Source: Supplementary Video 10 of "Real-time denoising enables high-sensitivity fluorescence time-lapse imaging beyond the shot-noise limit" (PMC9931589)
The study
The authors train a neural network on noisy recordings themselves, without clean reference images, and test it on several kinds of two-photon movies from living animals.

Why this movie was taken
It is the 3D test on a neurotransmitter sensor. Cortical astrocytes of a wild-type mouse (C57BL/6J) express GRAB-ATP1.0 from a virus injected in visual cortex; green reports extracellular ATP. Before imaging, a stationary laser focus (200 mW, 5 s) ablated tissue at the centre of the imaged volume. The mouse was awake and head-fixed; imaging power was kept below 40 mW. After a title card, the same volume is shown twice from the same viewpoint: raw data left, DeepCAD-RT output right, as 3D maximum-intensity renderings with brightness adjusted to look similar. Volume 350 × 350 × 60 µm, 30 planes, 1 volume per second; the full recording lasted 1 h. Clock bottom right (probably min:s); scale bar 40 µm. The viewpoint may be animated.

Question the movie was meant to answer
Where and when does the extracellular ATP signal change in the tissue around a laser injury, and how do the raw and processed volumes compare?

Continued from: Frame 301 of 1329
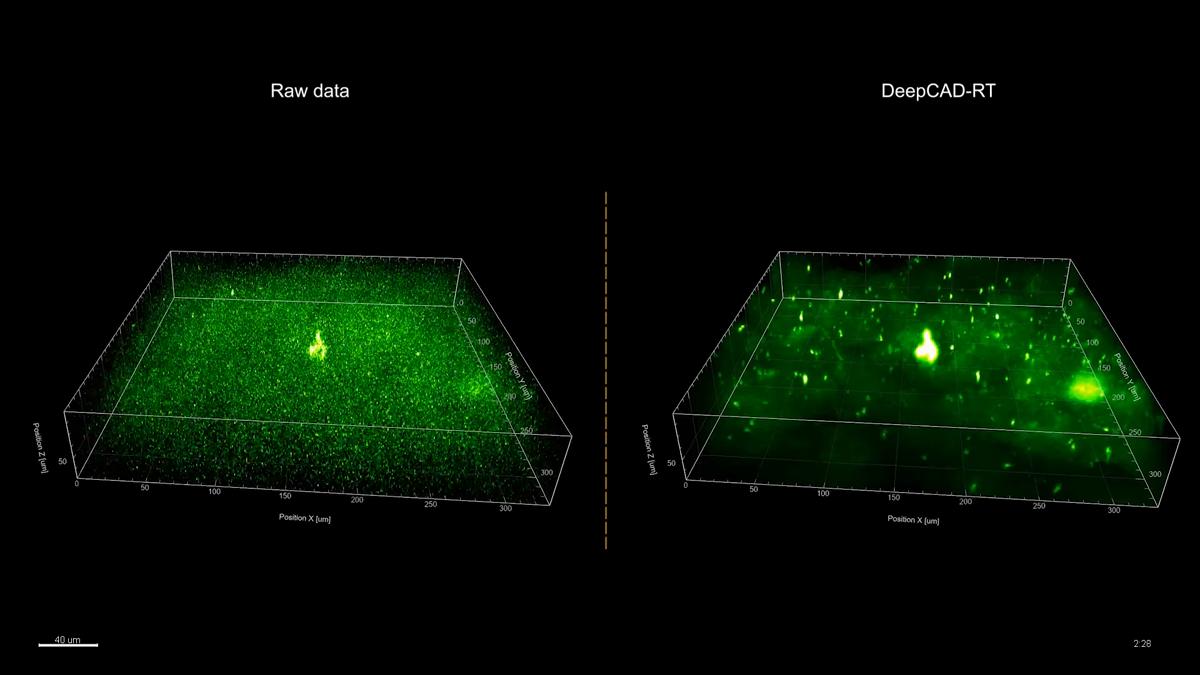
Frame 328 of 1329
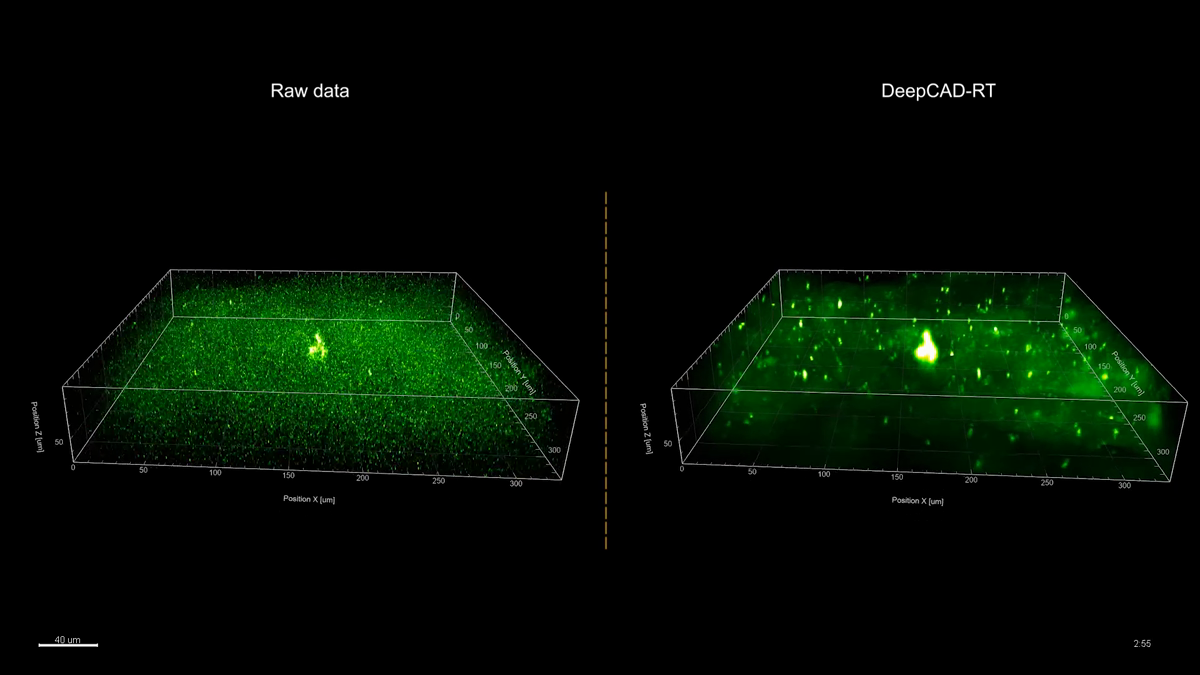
The cortex fires two more local ATP releases while the earlier one clears, all on the same side of the core. The repeating patch near the tissue edge falls from its strong level at 2:31 to a broad, weak glow by 2:46 that is still faintly there at 2:55. A falling peak with a soft, wide remnant fits ATP diffusing outward as ectonucleotidases break it down.

A compact patch farther along that edge, at or close to the site of the weak 1:54 event, is faint at 2:31, full strength by 2:34 in both volumes, clearly dimmer at 2:43 and nearly gone by 2:55. A third, weaker patch emerges in the opposite direction along the edge at about 2:43, levels off near 2:49 and is still close to that level at 2:55, so its release is longer than the compact burst. It is hard to see in the raw volume.

The middle site firing before both flanking sites could mean one triggers the others, perhaps through astrocyte calcium signalling, but no visible ATP front connects them and chance clustering is equally possible. The core stays steady.

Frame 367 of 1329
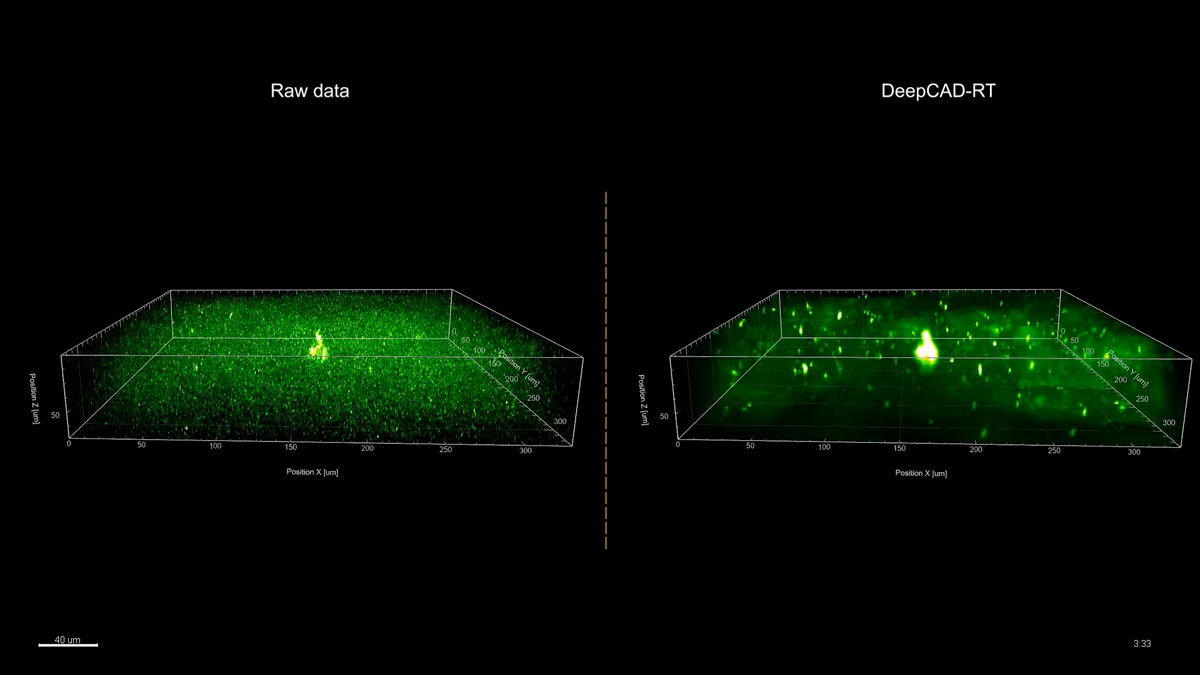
The cortex passes through a quieter stretch, with no new ATP burst as strong as the recent ones and none that stands out in the raw volume. The broad glow left at the repeating site is still visible at 2:55 and 3:01, then thins, and by 3:33 only uneven, weak fluorescence remains on that side. The soft patch at the outer edge also fades. This slow tail fits leftover ATP diffusing and being hydrolysed, although the flattening view overlays more tissue along each line of sight and makes weak changes hard to judge.

The lull suggests that release comes in clusters rather than at a steady rate, and gives no sign that the last three bursts recruited further neighbours.

The core stays bright while the glow clears, supporting stable fluorescence there, probably from burnt tissue. Seen from the side, it has a wide base and a narrow extension along the depth axis, which could reflect the axially elongated laser focus.

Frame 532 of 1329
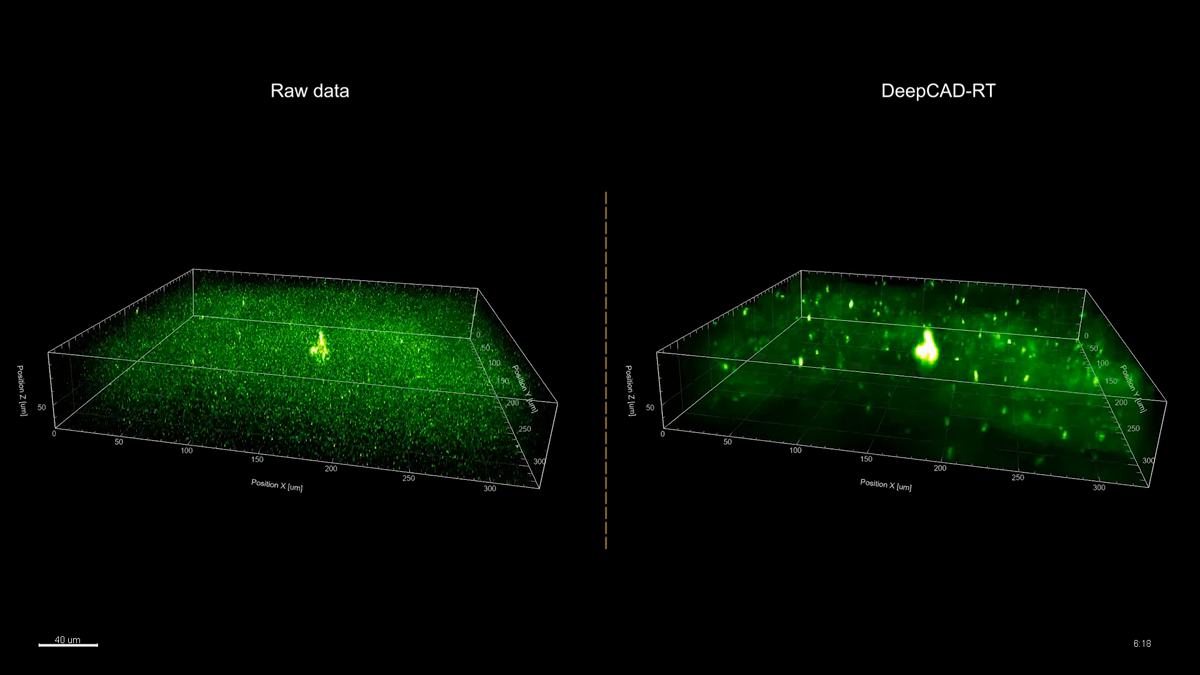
The cortex resumes local ATP release after a weaker stretch, again on the side of the core that was active before. From 3:33 to 4:26 only faint, diffuse patches vary there. A compact inner patch then rises within about 6 s, is bright at 4:31 and fades by about 4:50. A softer patch near the tissue edge rises at 4:50–4:53, holds to about 5:10 and is fading by 5:17. At 5:20–5:23 two patches brighten together: the inner one again, and one at the edge, at or near the patch just fading. The inner one is mostly gone by 5:40, the edge one by 6:00. Both inner pulses can be picked out in the raw volume; the edge signals are weaker there.

Two sites rising within the same 3–6 s could share a trigger, such as astrocyte calcium signalling, or simply coincide; the tissue between them shows no ATP front. The two inner pulses fit a single spot, which would make it a second repeating source, but this shallow view hides distance along the line of sight. The longer edge signal could mean sustained or repeated release.

The core stays steady.

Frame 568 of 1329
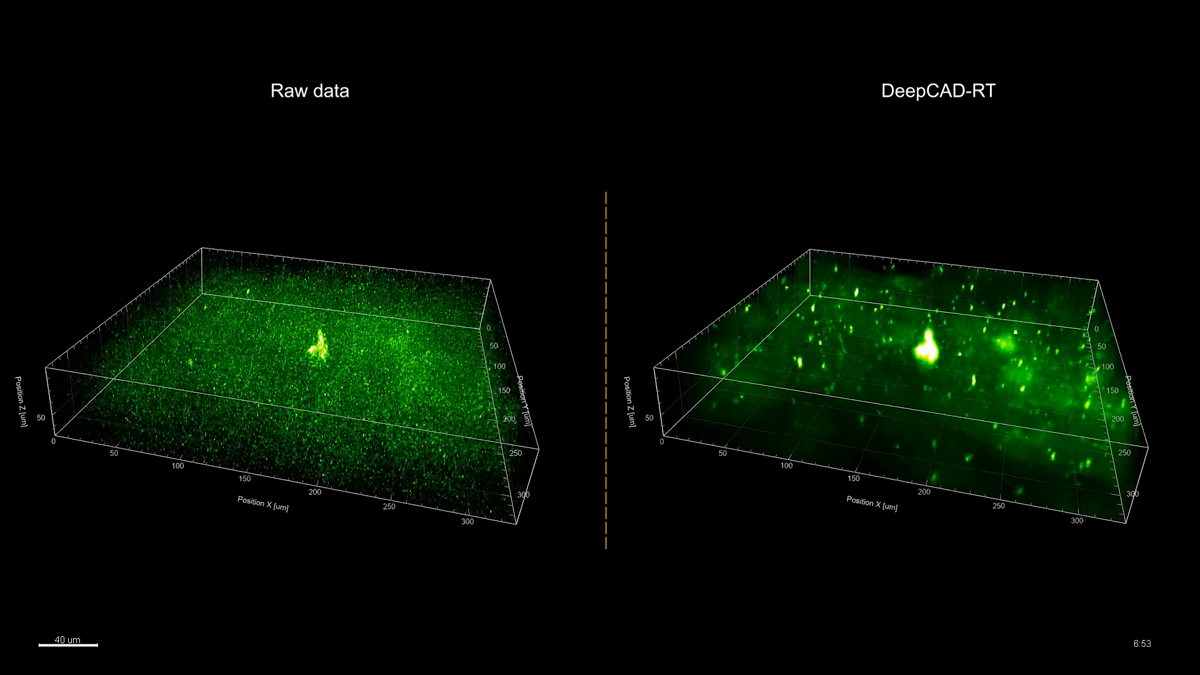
The cortex releases ATP at three nearby sites in quick succession, again on the active side of the core. A rounded patch about 25–30 µm wide, some 100 µm from the core, is absent at 6:30 and strong at 6:36, then broader and dimmer by 6:47, with a weak remnant at 6:53. Onset within 3–6 s and slower, widening decay fit a brief release followed by diffusion and hydrolysis.

A small spot at the tissue edge flares at 6:42–6:45, then weakens but lingers to the end of the interval. A third patch brightens from a faint glow at 6:48 and is strong by 6:51–6:53, farther back and nearer the core. The first and third are both visible in the raw volume.

The 5–10 s spacing could reflect one site triggering others, perhaps through purinergic calcium signalling, or coincidence. But the order goes outward, then back inward, and no ATP front joins the sites, so a single wave from the steady core is unlikely.

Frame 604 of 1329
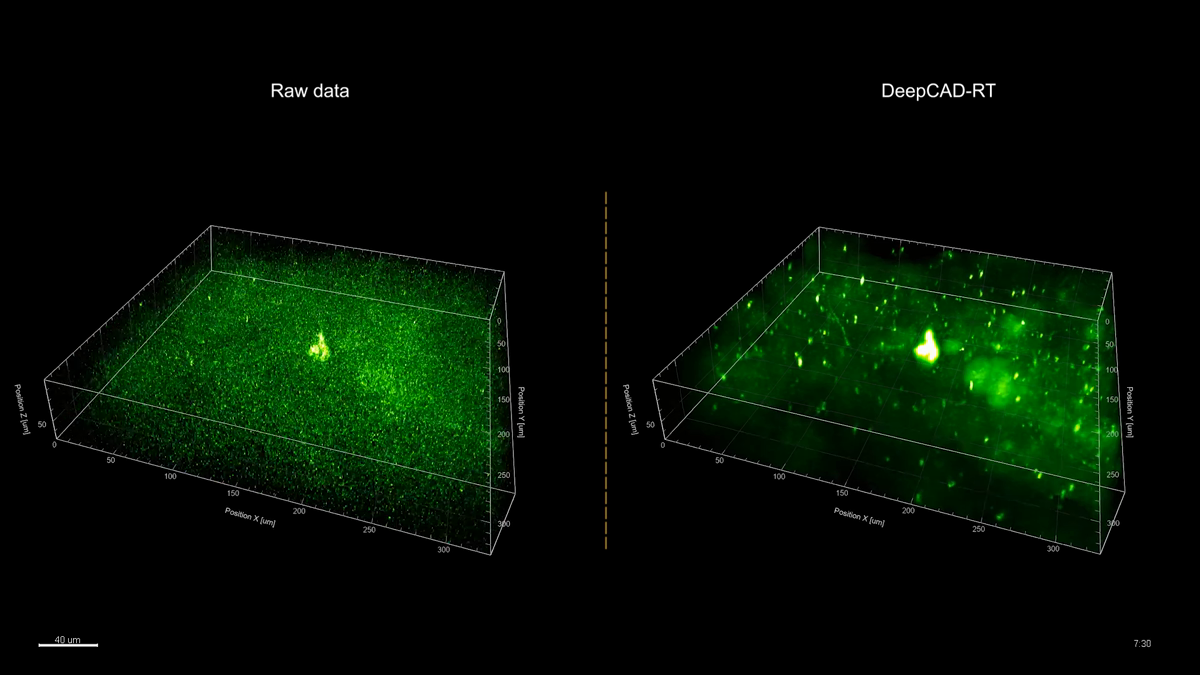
The cortex releases ATP at several new sites, now including one right beside the burn. The third patch of the last cluster fades to a faint remnant by 7:05. A brief patch at the far corner of the volume is bright at 7:11 and mostly gone by 7:17, and a small one farther back emerges around then and lingers.

At 7:23 a compact spot lights up about 20 µm from the core, while a larger patch begins farther out toward the active edge. By 7:30 the spot is dimmer and softer, but the larger patch is brighter and has grown to about 40 µm, with a lobed outline; it also shows in the raw volume. Six seconds is enough for ATP to diffuse this far, but the lobes could equally mean that neighbouring sources joined in.

The near spot shows that surviving tissue at the wound edge can report fresh ATP. A shared trigger with the larger patch is possible, but no front links them and the core stays steady.

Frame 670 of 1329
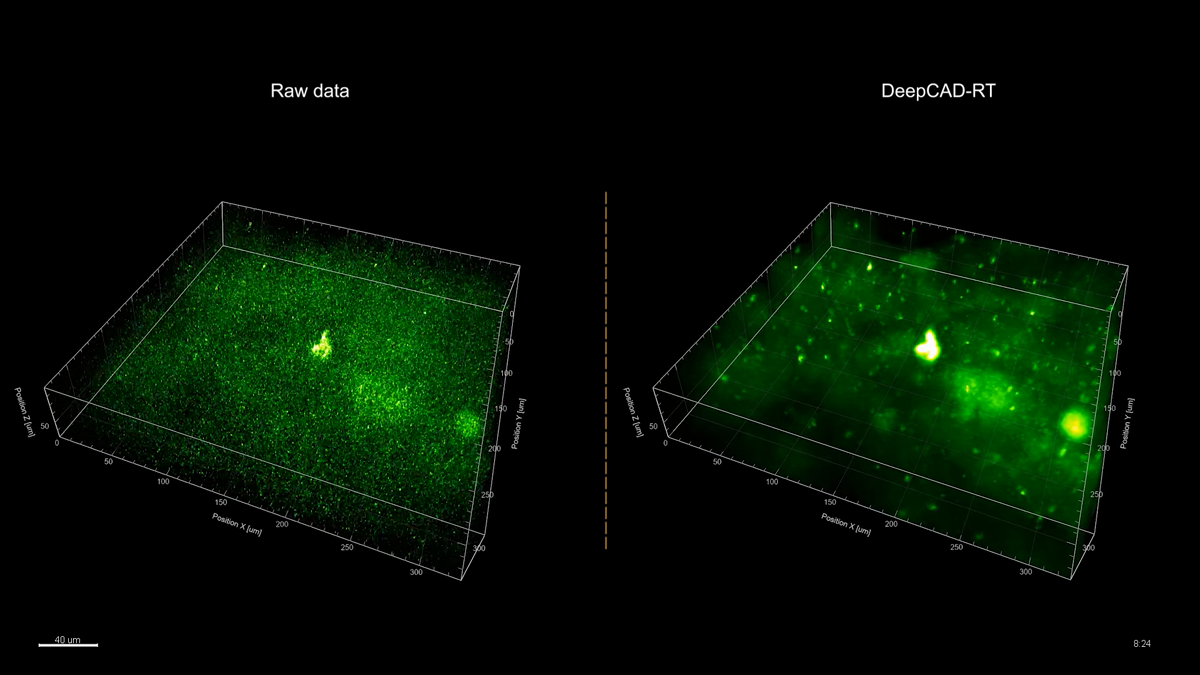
The cortex sustains one ATP signal for almost a minute, then starts a much brighter one elsewhere. The lobed patch near the core fills out by about 7:40, then holds a width of some 45 µm and is only modestly dimmer at 8:24, in both volumes; the rendering replays about 9 s near 7:43, so durations follow its clock. A single freely diffusing pulse should spread and fade sooner, so the source probably keeps releasing, or several overlapping sources do, with hydrolysis limiting the spread. The patch could also outline one astrocyte's sensor-bearing territory. Slow sensor unbinding alone is unlikely, since the spot beside the core lost more than half its signal within 6 s.

A small patch rises at the far edge, beside a dark gap, from about 8:09, peaks near 8:12 and is weaker at 8:24. A round patch about 20 µm wide emerges at the active edge at 8:15 and by 8:21 glows intensely in both volumes, within a few micrometres of the site that fired at 1:48 and 2:09. Release there again six minutes later favours a persistent, release-prone source over a dying cell. No front connects these sites or leaves the steady core, which favours local triggering.

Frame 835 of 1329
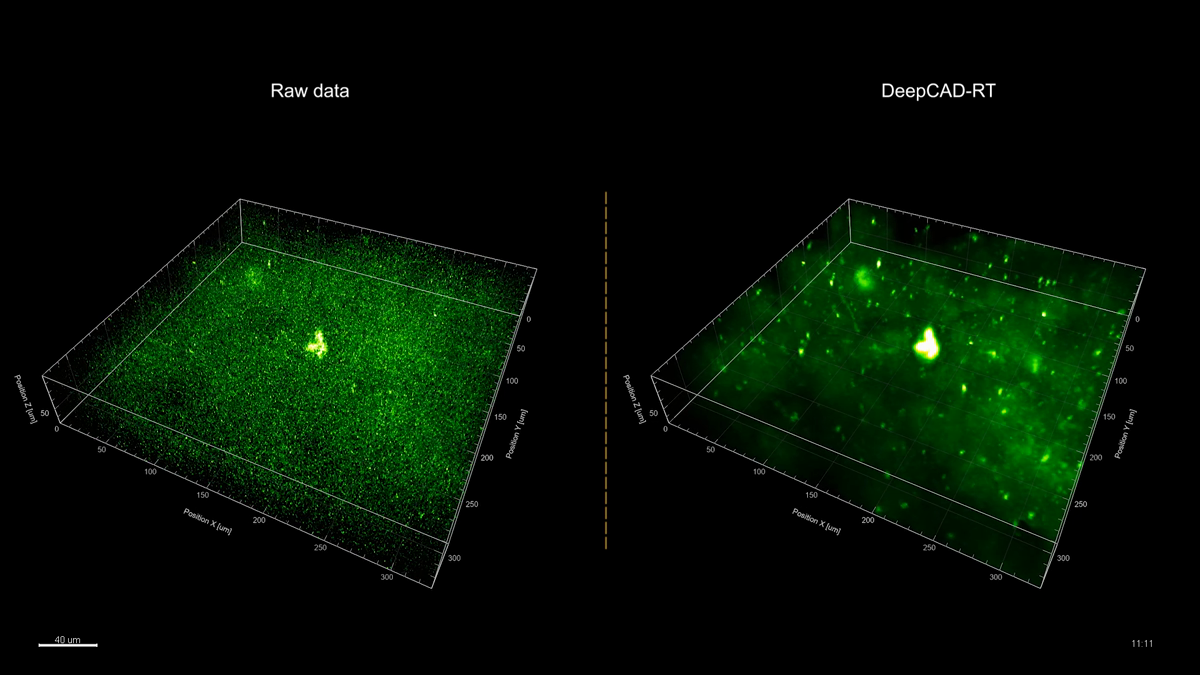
The cortex now shows that many ATP signals last about a minute or longer, not just seconds. The patch near the core holds at 8:51, weakens through 9:48 and merges into the background by about 10:20, nearly three minutes after it began. The edge patch stays near full strength to about 8:57 and fades only by about 9:50, so its release was also sustained or repeated.

A third site starts as a small spot just before 8:51, grows to a patch about 25–30 µm wide by 9:19, then turns ragged by 10:16 and is gone by 10:44. Freely diffusing ATP would spread much farther in that time, so continued release balanced by hydrolysis probably holds each patch local. A compact edge spot rises near 9:05, stays bright to about 9:54 and shrinks to a trace by 10:16.

After the quiet view at 10:44, two fresh signals appear by 11:05: a patch on the opposite side of the core, in both volumes, and a small spot on the active side at the same position as the 6:36 burst. That second site can therefore also release more than once. The core stays steady, again favouring independent sources.

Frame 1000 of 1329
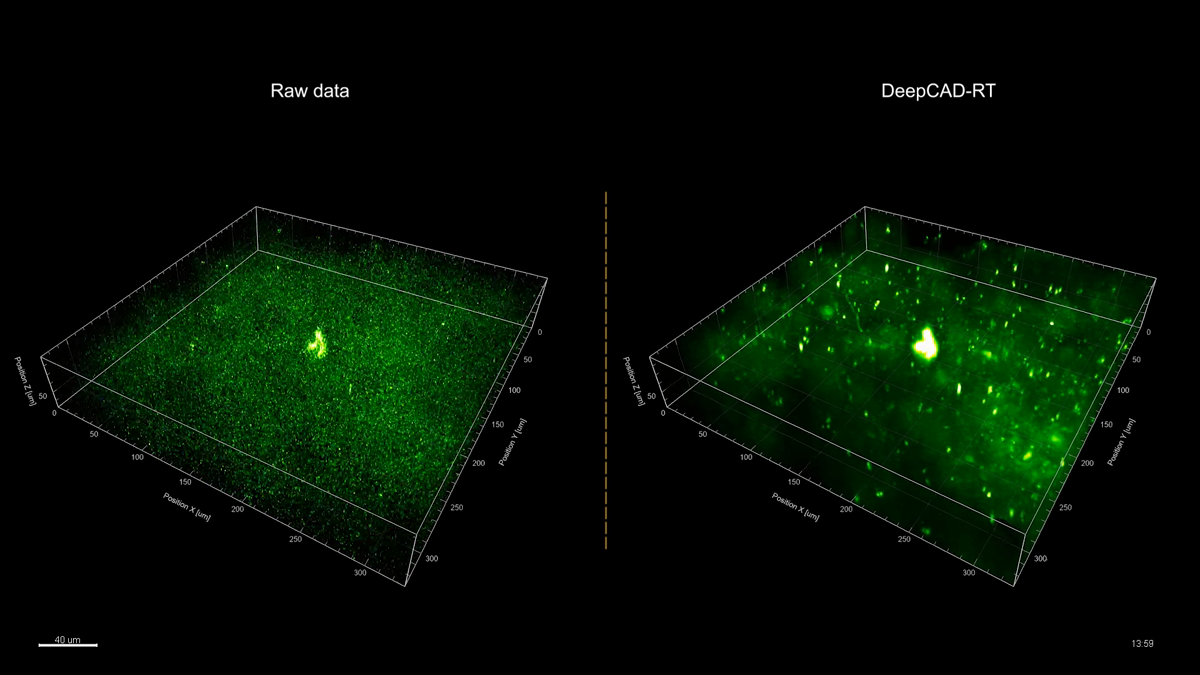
The cortex goes on releasing ATP at separate sites nearly 14 minutes into the recording, with several firing together before one large signal at the active edge. The patch opposite that edge fades by 11:38, while a small edge spot is lit from about 11:30 and lost by 12:00. Around 11:45 a strong burst rises within about 6 s at the far edge, more than 100 µm away from the active edge, and fades over the next half minute. The spot some 100 µm from the core, on the active side, strengthens at the same time, peaks near 11:50 and is weak by 12:20. Both show in the raw volume, so two distant sites peak within seconds of each other with no front between them.

From about 12:15 a lobed patch, about 25–30 µm wide, glows intensely at or beside the edge spot, close to the site that fired at 1:48 and 8:15. It is strong to about 13:04, weakens by 13:30 and leaves only a trace at 13:59. The faster rise than fall, with little spread, again fits sustained local release balanced by hydrolysis.

Across the core, weak patches at 13:15–13:40 give way to a different small spot by 13:55, so release is not confined to one side. The surrounding glow shows no lasting build-up, and the core remains steady.

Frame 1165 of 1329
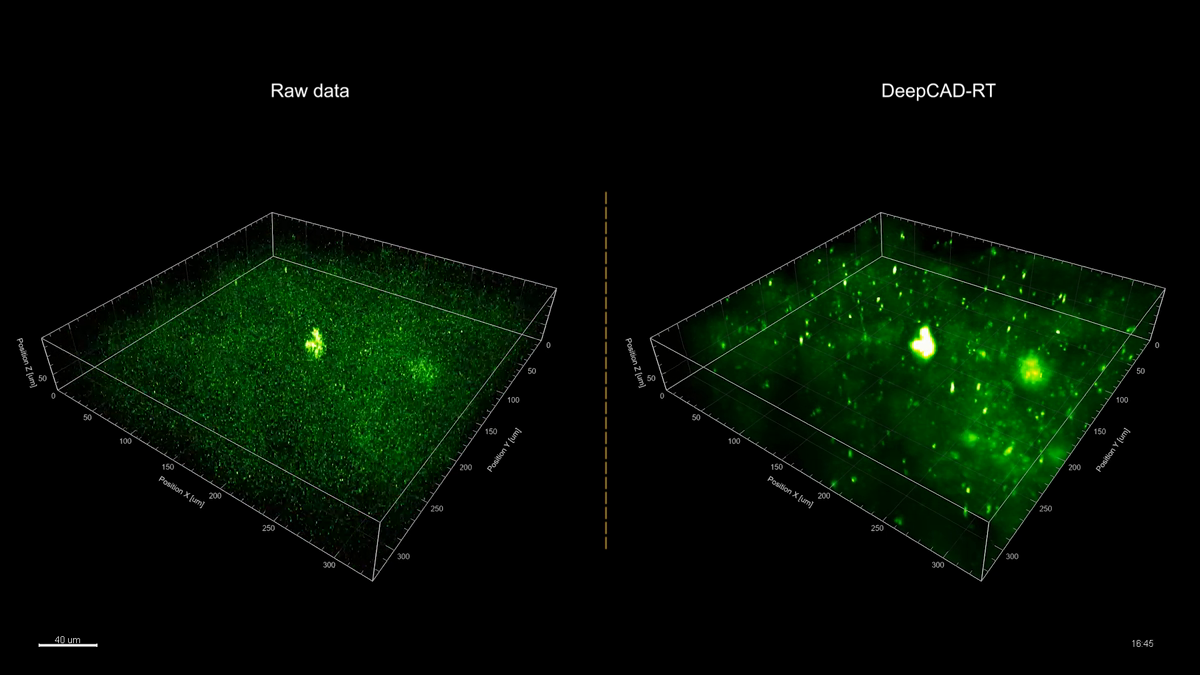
The cortex passes through another weak stretch, then releases ATP strongly at two sites it has used before, on its more active side. The small spot across the core outlasts 14:52 and is only a trace at 15:23, so it too was sustained for about a minute. At 15:45 a round patch lights up at the tissue edge, within about 10 µm of the earlier edge releases; it is strong to about 16:20 and nearly lost by 16:45. A second patch rises from 15:57, at the same position as the 6:36 and 11:05–11:50 signals some 100 µm from the core. It is near its peak by 16:10 and only slightly dimmer at 16:45, still about 20–25 µm wide. Both show in the raw volume.

The second starting about 10 s after the first would allow one to trigger the other, but the tissue between them shows no ATP front. Two sites each firing several times over many minutes favours a few release-prone cells, or cells in places with repeated triggers. The second patch's steady width again suggests continued release balanced by hydrolysis.

A weak spot at the far edge near 16:19 is brief, and a third patch is emerging toward the active corner at 16:36–16:45. The core stays steady, so more than 16 minutes in, release shows no sign of stopping.

